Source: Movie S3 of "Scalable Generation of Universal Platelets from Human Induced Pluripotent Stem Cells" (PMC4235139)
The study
The authors make platelets from human induced pluripotent stem cells (iPSCs) without serum or feeder cells, and test how they behave in vitro and in living mice.

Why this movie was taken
It is the inhibitor condition of the in vivo test. Intravital bright-field and fluorescence microscopy of a cremaster muscle arteriole in a live NOD/SCID mouse depleted of macrophages; the arteriole wall is injured with a laser. Red: mouse platelets (Dylight 649 anti-mouse CD42 antibody). Green: human iPSC platelets loaded with calcein AM (3 million, infused through a femoral artery cannula immediately after injury). Green overlapping red appears yellow. ReoPro (100 µg per mouse), a specific inhibitor of human αIIbβ3 integrin, is given. Single panel, scale bar 10 µm. Data were collected for 5 min after injury; no clock is printed and the frame interval is not stated.

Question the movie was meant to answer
When human αIIbβ3 is inhibited, how do the infused iPSC platelets and the mouse platelets behave at the injury site?

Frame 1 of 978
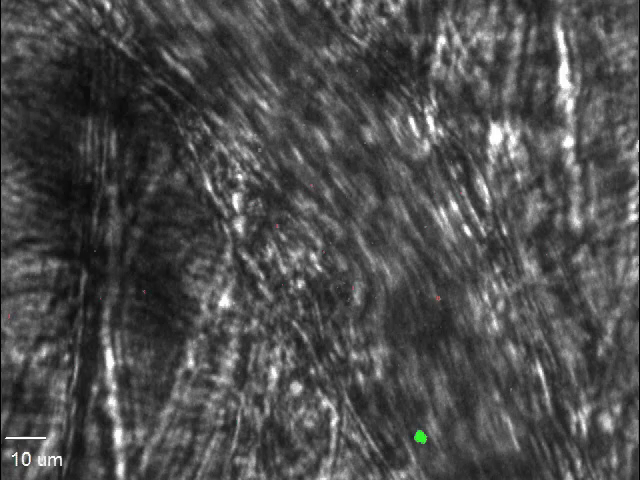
This cremaster arteriole crosses the muscle obliquely, its lumen filled with blood cells drawn out into streaks along the vessel axis, which suggests that flow is brisk. The lumen is bounded by the vessel wall, with striated muscle fibres beside it. In an intact arteriole the endothelium keeps platelets quiescent. From other work, laser injury to the wall generates thrombin and exposes adhesive ligands; platelets attach, partly through the GPIb (CD42) complex, and activated αIIbβ3 then binds fibrinogen and von Willebrand factor, bridging platelet to platelet into a thrombus. ReoPro blocks the human integrin but hardly the mouse one, so the host's platelets should still be able to build a thrombus, while the experiment asks whether iPSC platelets need their own αIIbβ3 to join it.

At this moment no thrombus is visible: the CD42 label on mouse platelets amounts to scattered specks, near background, with no cluster on the wall. One calcein-loaded body, about 3 µm across and so platelet-sized, lies in the downstream or upstream lumen, away from the vessel's middle stretch; its retained dye indicates an intact membrane. It shows that human cells have already reached this vessel, but a single frame cannot tell whether it is circulating or attached. The injury site is not yet identifiable.

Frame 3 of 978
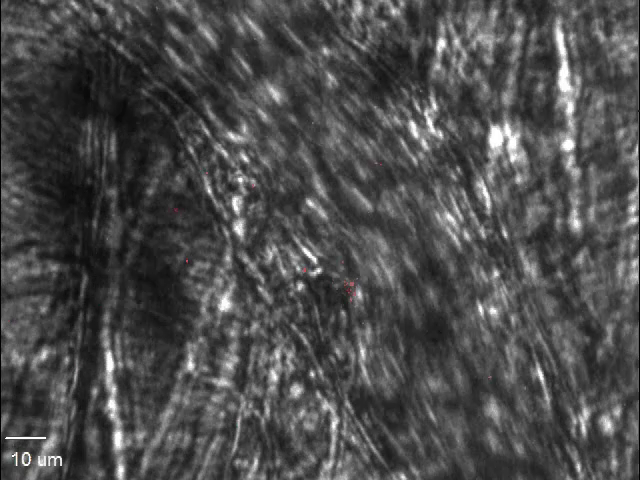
Mouse platelets may be starting to gather at the vessel wall. A loose group of CD42 specks about 4 µm across, room for only one or a few platelets, now lies at the lumen-facing edge of a small rounded bulge on one side of the arteriole. The bulge was already faintly present in the first frame with almost no label, and blood streaks curve around it, so it is the first candidate for the injury site. If so, host platelets are probably being captured there through GPIb and collagen receptors, with thrombin beginning to activate them. The signal is weak and could still be a passing platelet; persistence would support adhesion.

The calcein-loaded human body has gone, and none is visible elsewhere. It was most likely circulating and swept away by flow, though release from a brief attachment or a shift out of focus is possible. Its loss says nothing yet about αIIbβ3 blockade, because it was not at the bulge.

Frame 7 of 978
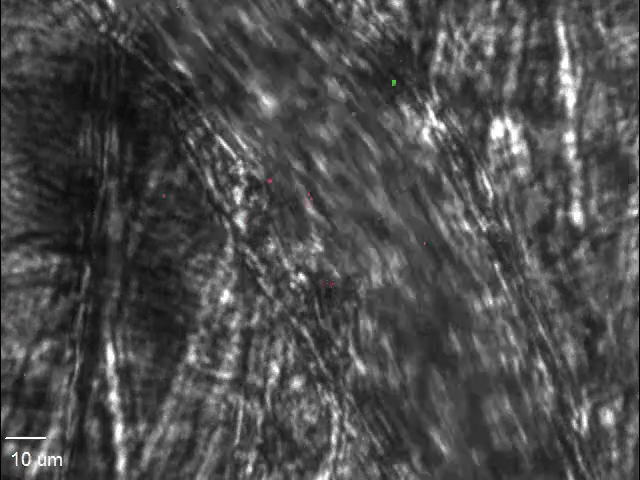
Mouse platelets are probably being held loosely at the bulge, without yet building a thrombus. The CD42 specks stay at its lumen-facing edge into the next frame, already fainter, which argues against a single platelet passing in the stream. By now a similarly weak group lies about 5 µm away, set back within the bulge, while the surrounding muscle has not moved. Platelets may have shifted along the surface, or one set may have detached and another taken its place. Such exchange would fit early GPIb tethering, whose bonds form and break quickly until integrins make adhesion firm, but signal this close to background cannot prove it. Other CD42 specks appear in the lumen nearer the same wall, probably circulating platelets.

One small calcein-positive body, only 1–2 µm across, lies beside the opposite wall, well away from the bulge. It may be a human platelet or a fragment in transit. No human cell has yet been seen at the bulge, so αIIbβ3 blockade remains untested here.

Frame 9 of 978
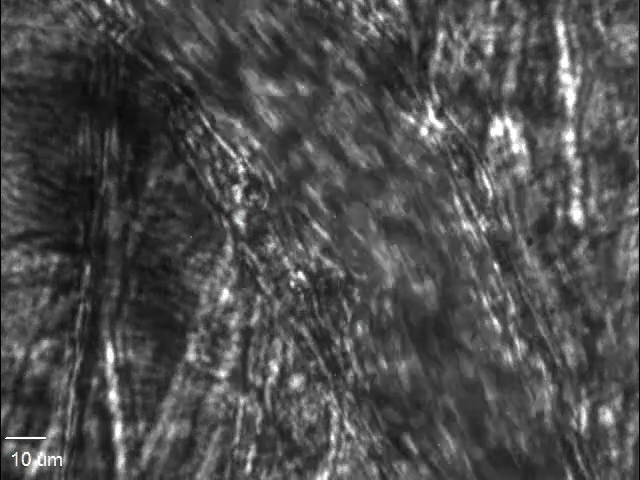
No platelet has formed a lasting attachment to the arteriole wall so far. The CD42 signal at the bulge has faded to background, and the mouse platelet specks along the same side of the lumen are gone too. Platelets held by activated αIIbβ3 would be expected to stay and recruit others, so the thrombus has probably not started here, and the laser may not yet have injured this stretch. This weakens my earlier reading of loose tethering at the bulge: passing platelets or near-background signal now explain it as well. A speck among the muscle fibres, outside the lumen, vanished at the same time, so detection noise may account for some of the loss.

The small calcein-positive body has also gone, most likely carried off by the blood, whose cell pattern keeps changing while the walls and muscle stay put. Without a thrombus to join, its departure says nothing about αIIbβ3 blockade.

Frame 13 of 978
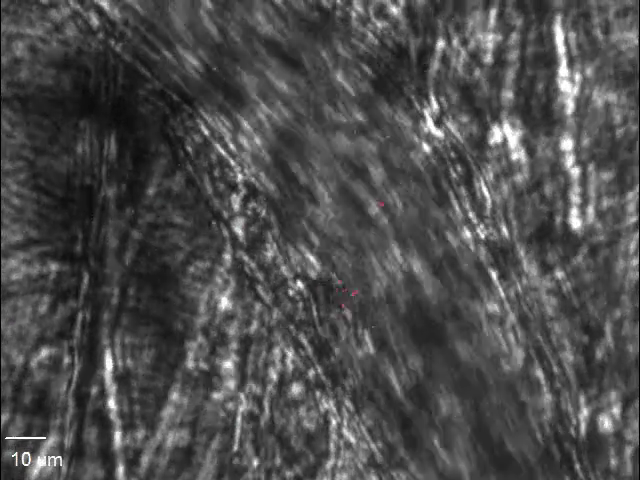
Mouse platelets are again at the arteriole wall, and this is probably early, reversible contact rather than a growing thrombus. A loose group of CD42 specks about 6 µm across, enough for a few platelets, has appeared at the lumen-facing edge in the region of the bulge, where there was none at the start of the interval. Its return to this region makes purely random noise less likely and keeps this the leading candidate injury site, though platelets skimming the wall would look similar. A separate CD42 speck in mid-lumen is most likely a platelet in transit.

The specks look stable over the last two frames, but the streaming blood cells and the mid-lumen speck also stand still while flow should be brisk. The image is therefore probably a repeat, and it cannot show firm integrin-dependent adhesion.

No distinct calcein-loaded human platelet is visible at this group, so αIIbβ3 blockade is still untested here.

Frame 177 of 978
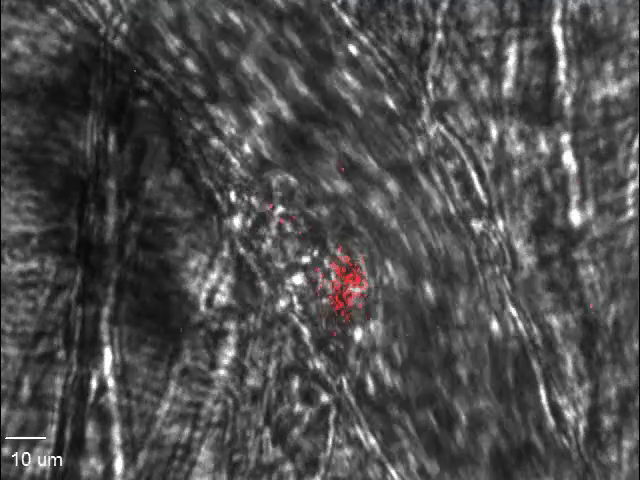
Mouse platelets have now built a thrombus at the bulge, which makes this almost certainly the injury site. A lasting CD42-labelled cluster took hold around frame 50, and the mass now measures roughly 10 by 15–18 µm, room for dozens of platelets. It holds its place while blood streams past, so adhesion is firm, probably because thrombin-activated mouse αIIbβ3 links platelets through fibrinogen. This fits ReoPro sparing the host integrin. Its label flickers and thinned for a while around frames 129–145, but over the later views the labelled area is still increasing, so recruitment continues. Granular material, with a few CD42 specks, extends along the same wall; it may be damaged wall or sparsely labelled platelets.

Human platelets do reach the thrombus without staying. Around frames 133–139 what is probably one calcein-loaded body travelled along the granular wall, over the lumen-facing side of the mouse mass and off its far end, about 12 µm between sampled views, slower than most human bodies, which last a single view. Another lay beside the mass for one view near frame 163. The path shows which way blood runs, placing the granular stretch upstream of the thrombus. Contact without arrest is what αIIbβ3 blockade predicts, but platelets also roll or pass unaided.

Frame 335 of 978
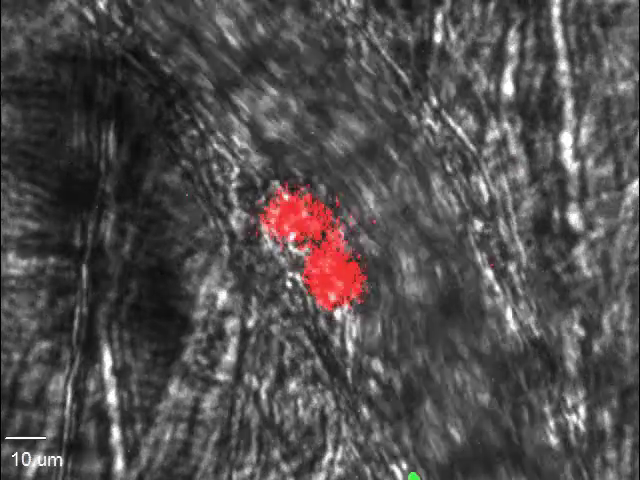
Mouse platelets have enlarged the thrombus along the injured wall, as expected if ReoPro leaves their own αIIbβ3 working. A second dense lobe has formed just upstream of the first, where granular material carried only a few CD42 specks, so that stretch was probably already capturing platelets on damaged wall. The joined lobes span about 35 µm. CD42 label almost vanished near frames 207 and 247 and came back within a few views as the surrounding tissue changed its look, which is focus rather than embolisation; part of the change from speckled to solid label therefore reflects depth. After about frame 250 the growth is real: labelled area rises from about 260 to over 400 µm² and is still increasing. Blood still streams past, so the vessel is not blocked.

Human platelets have met this surface repeatedly without accumulating. Around frames 213–221 one calcein-loaded body moved off the upstream lobe toward the waist, slowing from about 5 µm to less than 1 µm between sampled views, then disappeared, as a platelet that tethers but fails to arrest would. Others lay beside the lobes for a single view. A point of calcein overlap 1–2 µm across in the newer lobe was equally fleeting. This fits αIIbβ3 blockade preventing firm arrest, though detachment, a change of depth and simple passage cannot be separated.

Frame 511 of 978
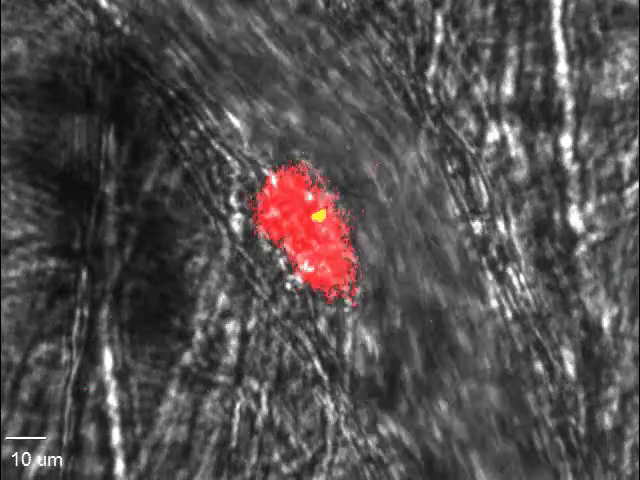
Mouse platelets have filled the waist between the two lobes and extended the upstream one by several micrometres, so the thrombus is now a single CD42-labelled mass nearly 40 µm long. Its labelled area has risen by roughly 40% to about 580 µm², while the downstream lobe has not grown. Growth has slowed over the latest frames, probably as recruitment is nearly balanced by loss and by platelet contraction, and blood still streams past.

One human platelet has been captured and kept. A calcein-positive body about 4 µm across arrived at the lumen-facing edge of the upstream lobe near frame 339 and has been present in essentially every sampled view since. It began largely free of CD42 overlap and then shifted about 4–5 µm toward the injured wall, becoming fully overlapped while the lumen edge stayed beyond it. Mouse platelets are probably building around it or drawing it in as they contract, although overlap alone cannot show depth. αIIbβ3 blockade is therefore not preventing every stable association; GPIb or collagen receptors, trapping between mouse platelets or incomplete blockade could hold it. Larger calcein bodies, up to about 8 µm and perhaps small clusters, passed or overlapped the mass for a single view and did not stay. Accumulation remains minimal, consistent with ReoPro limiting human recruitment, but that needs the uninhibited comparison.

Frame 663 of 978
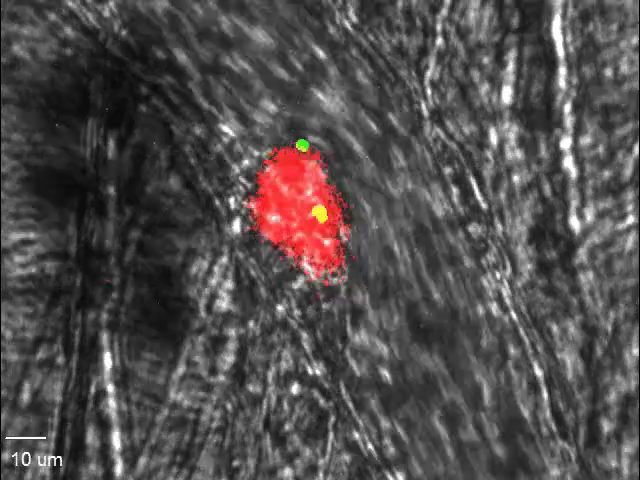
Human platelets are now being held at two places on the thrombus. The body captured earlier is still in place and overlapped by CD42 label. Late in this interval, at about frame 657, a second one, about 3 µm across, arrived at the upstream tip, where blood streaks bend around the mass. It has stayed there over several views while the blood pattern changed, at the border of the CD42 label. Before it, around frames 597–611, a calcein-loaded body about 4–5 µm across held to the lumen-facing flank near the downstream end through eight successive sampled views, changed from compact to notched, and was gone by 613. That is reversible attachment: a human platelet can stop on this surface but may not stay. Anchorage may be GPIb–von Willebrand factor, collagen receptors or residual human αIIbβ3. Most other calcein-loaded bodies lasted a single view and were probably passing. This suits inefficient, often unstable recruitment under ReoPro, not complete exclusion, but cannot prove the drug's effect.

Mouse platelets reached their largest labelled area, about 600 µm², near frame 620 and have reshaped the thrombus without enlarging it overall: it extends about 5 µm further upstream, while the downstream end has receded by about 4 µm and is sparser. Recruitment on the upstream face, shedding on the lee side and contraction probably contribute.

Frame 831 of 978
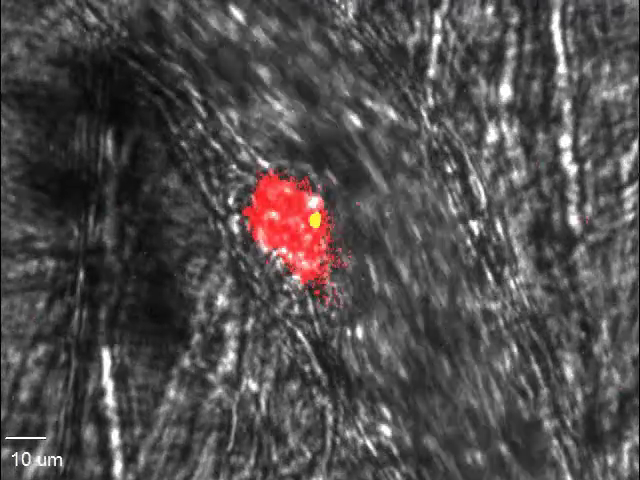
The mouse platelet thrombus is now losing or compacting material rather than growing. Its CD42-labelled area has fallen by about a fifth: the upstream tip has drawn back about 4 µm and the lumen-facing side by a couple of micrometres, leaving sparse label trailing downstream. Loosely activated outer platelets are probably detaching while mouse αIIbβ3 and myosin tighten the core; other work describes such shedding of a loose shell from a packed core (PMC9604507). Blood still streams past.

The human platelet at the tip was lost by about frame 679, roughly twenty frames after it arrived and before the mouse platelets beneath it had clearly drawn back. It probably let go of a surface that was still there. A focus change began at the same moment, but the cell did not return when focus recovered.

The longer-held human platelet is back at its old place, now nearer the receding lumen edge. It flickered around frames 693–719 and was undetected from about 753 to 823, although CD42 label stayed dense for most of that time. The tissue looked different during both gaps and the calcein returned as the view was restored, so depth probably hid the same cell, although replacement by another cannot be excluded. A calcein-positive mass about 11 µm across, probably a cluster, touched the downstream end for one view near frame 793 and left. Lasting human retention remains rare, as αIIbβ3 blockade predicts.

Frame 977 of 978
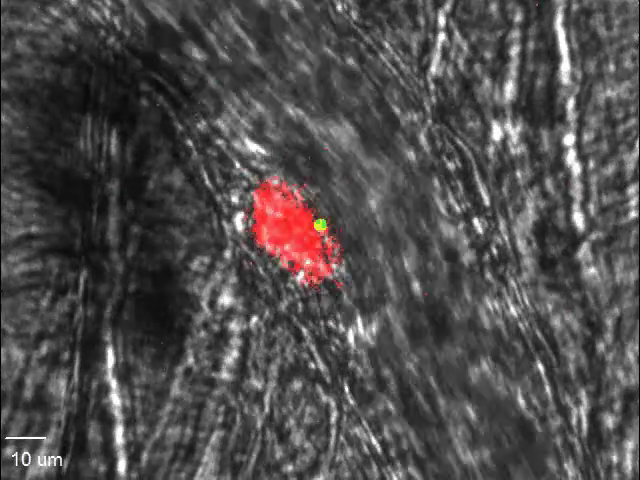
Mouse platelets are probably consolidating the thrombus late in their response, with no sign of new net growth. The CD42-labelled mass has become about 3–4 µm narrower, mostly at its lumen-facing shoulder, and its area has slipped by a further 15% or so to about 380 µm²; the sparse trailing label has largely gone. The loss is gradual, without a visible break-off, while blood streams past, so mouse αIIbβ3 is probably still holding a contracting core after loose outer platelets were shed. Growth, shrinkage and then stabilisation is the usual course of a non-occlusive arterial thrombus (PMC13004377), though a final stable plateau has not been reached here.

One human platelet remains attached, within about 1 µm of its earlier position once tissue motion is allowed for. The lumen edge of the mouse mass has come to it, so the retreat of surrounding mouse platelets probably exposed it. Its calcein disappears around frames 853–873, when the tissue view also changes, and briefly around 923–931, then persists to the end, so gaps in detection still recur without loss of the cell. Other calcein-loaded bodies, about 3–7 µm across, appear for one or two views and leave, probably in transit.

The ending fits ReoPro sparing host thrombus formation while limiting human incorporation: human cells met this thrombus several times, but only one is held now. Only the uninhibited comparison can assign this to αIIbβ3.

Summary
In an injured arteriole, platelets attach to the damaged wall. From other work, thrombin then activates them, and αIIbβ3 links platelet to platelet while GPIb supports initial capture. Times here are frame numbers because the frame interval is unknown.

Through frame 13, mouse platelets showed only weak, reversible or doubtful contact with the wall. A lasting cluster took hold around frame 50 and was roughly 10 by 15–18 µm by frame 177. A second lobe filled the stretch just upstream from about frame 200 and became dense by about 335; brief losses of label near 207 and 247 are focus, not embolisation. The lobes merged into one mass that peaked at about 600 µm² near frame 620, extending upstream while its downstream end receded. It then shrank gradually to about 380 µm² at frame 977, probably through shedding and contraction. Growth followed by shrinkage is typical of non-occlusive arterial thrombi (PMC13004377). Blood kept flowing past throughout.

Most calcein-loaded human cells passed by. Some touched the thrombus and left: one travelled across it around 133–139, one slowed over the upstream lobe around 213–221, one held to its flank around 597–611, and one held to its upstream tip around 657–677. One was captured near frame 339 and was still there at the end, with gaps in detection.

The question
This movie answers the question partly. Mouse platelets formed a substantial thrombus and kept a compact mass to the end, consistent with ReoPro sparing their integrin. Human iPSC platelets met the thrombus repeatedly but rarely stayed: one was kept from about frame 339 to 977, and two stopped only for some fifteen to twenty frames. Human recruitment was therefore rare and often unstable, but not abolished.

The uninhibited companion movie (S2) looks very different. There many human platelets accumulate, some on the wall before mouse label appears, and calcein covers about a fifth of the thrombus area around its peak, against 2–3% here. Sightings of free human bodies differ much less, roughly 180 against 130 in similar numbers of views, so poor delivery alone is an unlikely explanation. This supports the inhibitor label and a role for human αIIbβ3 in firm arrest. It remains one vessel per condition, with a larger thrombus in the companion and no treatment label here, so it does not prove the cause.

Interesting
First, one human platelet was probably held for about two thirds of the movie despite expected blockade. It arrived at the lumen edge and then shifted 4–5 µm toward the wall as CD42 label came to overlap it, which suggests that mouse platelets built around it or drew it in. GPIb, collagen receptors, trapping or incomplete blockade could explain the initial hold. Retention is fairly certain, though gaps, notably around 753–823 and probably due to focus, leave identity slightly open; mechanism is a guess. Blocking human GPIb or GPVI, and measuring ReoPro occupancy, would test it.

Second, the thrombus shifted upstream along the wall. The first dense lobe at frame 177 lies almost wholly outside the final mass. Growth on the upstream face with loss on the lee side could do this; early platelets may also have been pulled inward or lost detectable CD42. The shift remains after correcting for tissue motion, but its cause is uncertain. Tracking single labelled platelets with a second platelet marker, with and without myosin inhibition, would distinguish these.

Third, some human platelets stopped and then let go. The one at the tip was lost by about frame 679, before the mouse edge beneath it had clearly receded, so loss of the host's outer shell is not needed to explain it. Weak αIIbβ3-independent tethers that fail under flow are a plausible reason. Confidence is low from two such events, and a focus change coincided with one. Measuring attachment times per human cell, with and without ReoPro, using fast volumetric imaging and a non-leaking label, would test it.

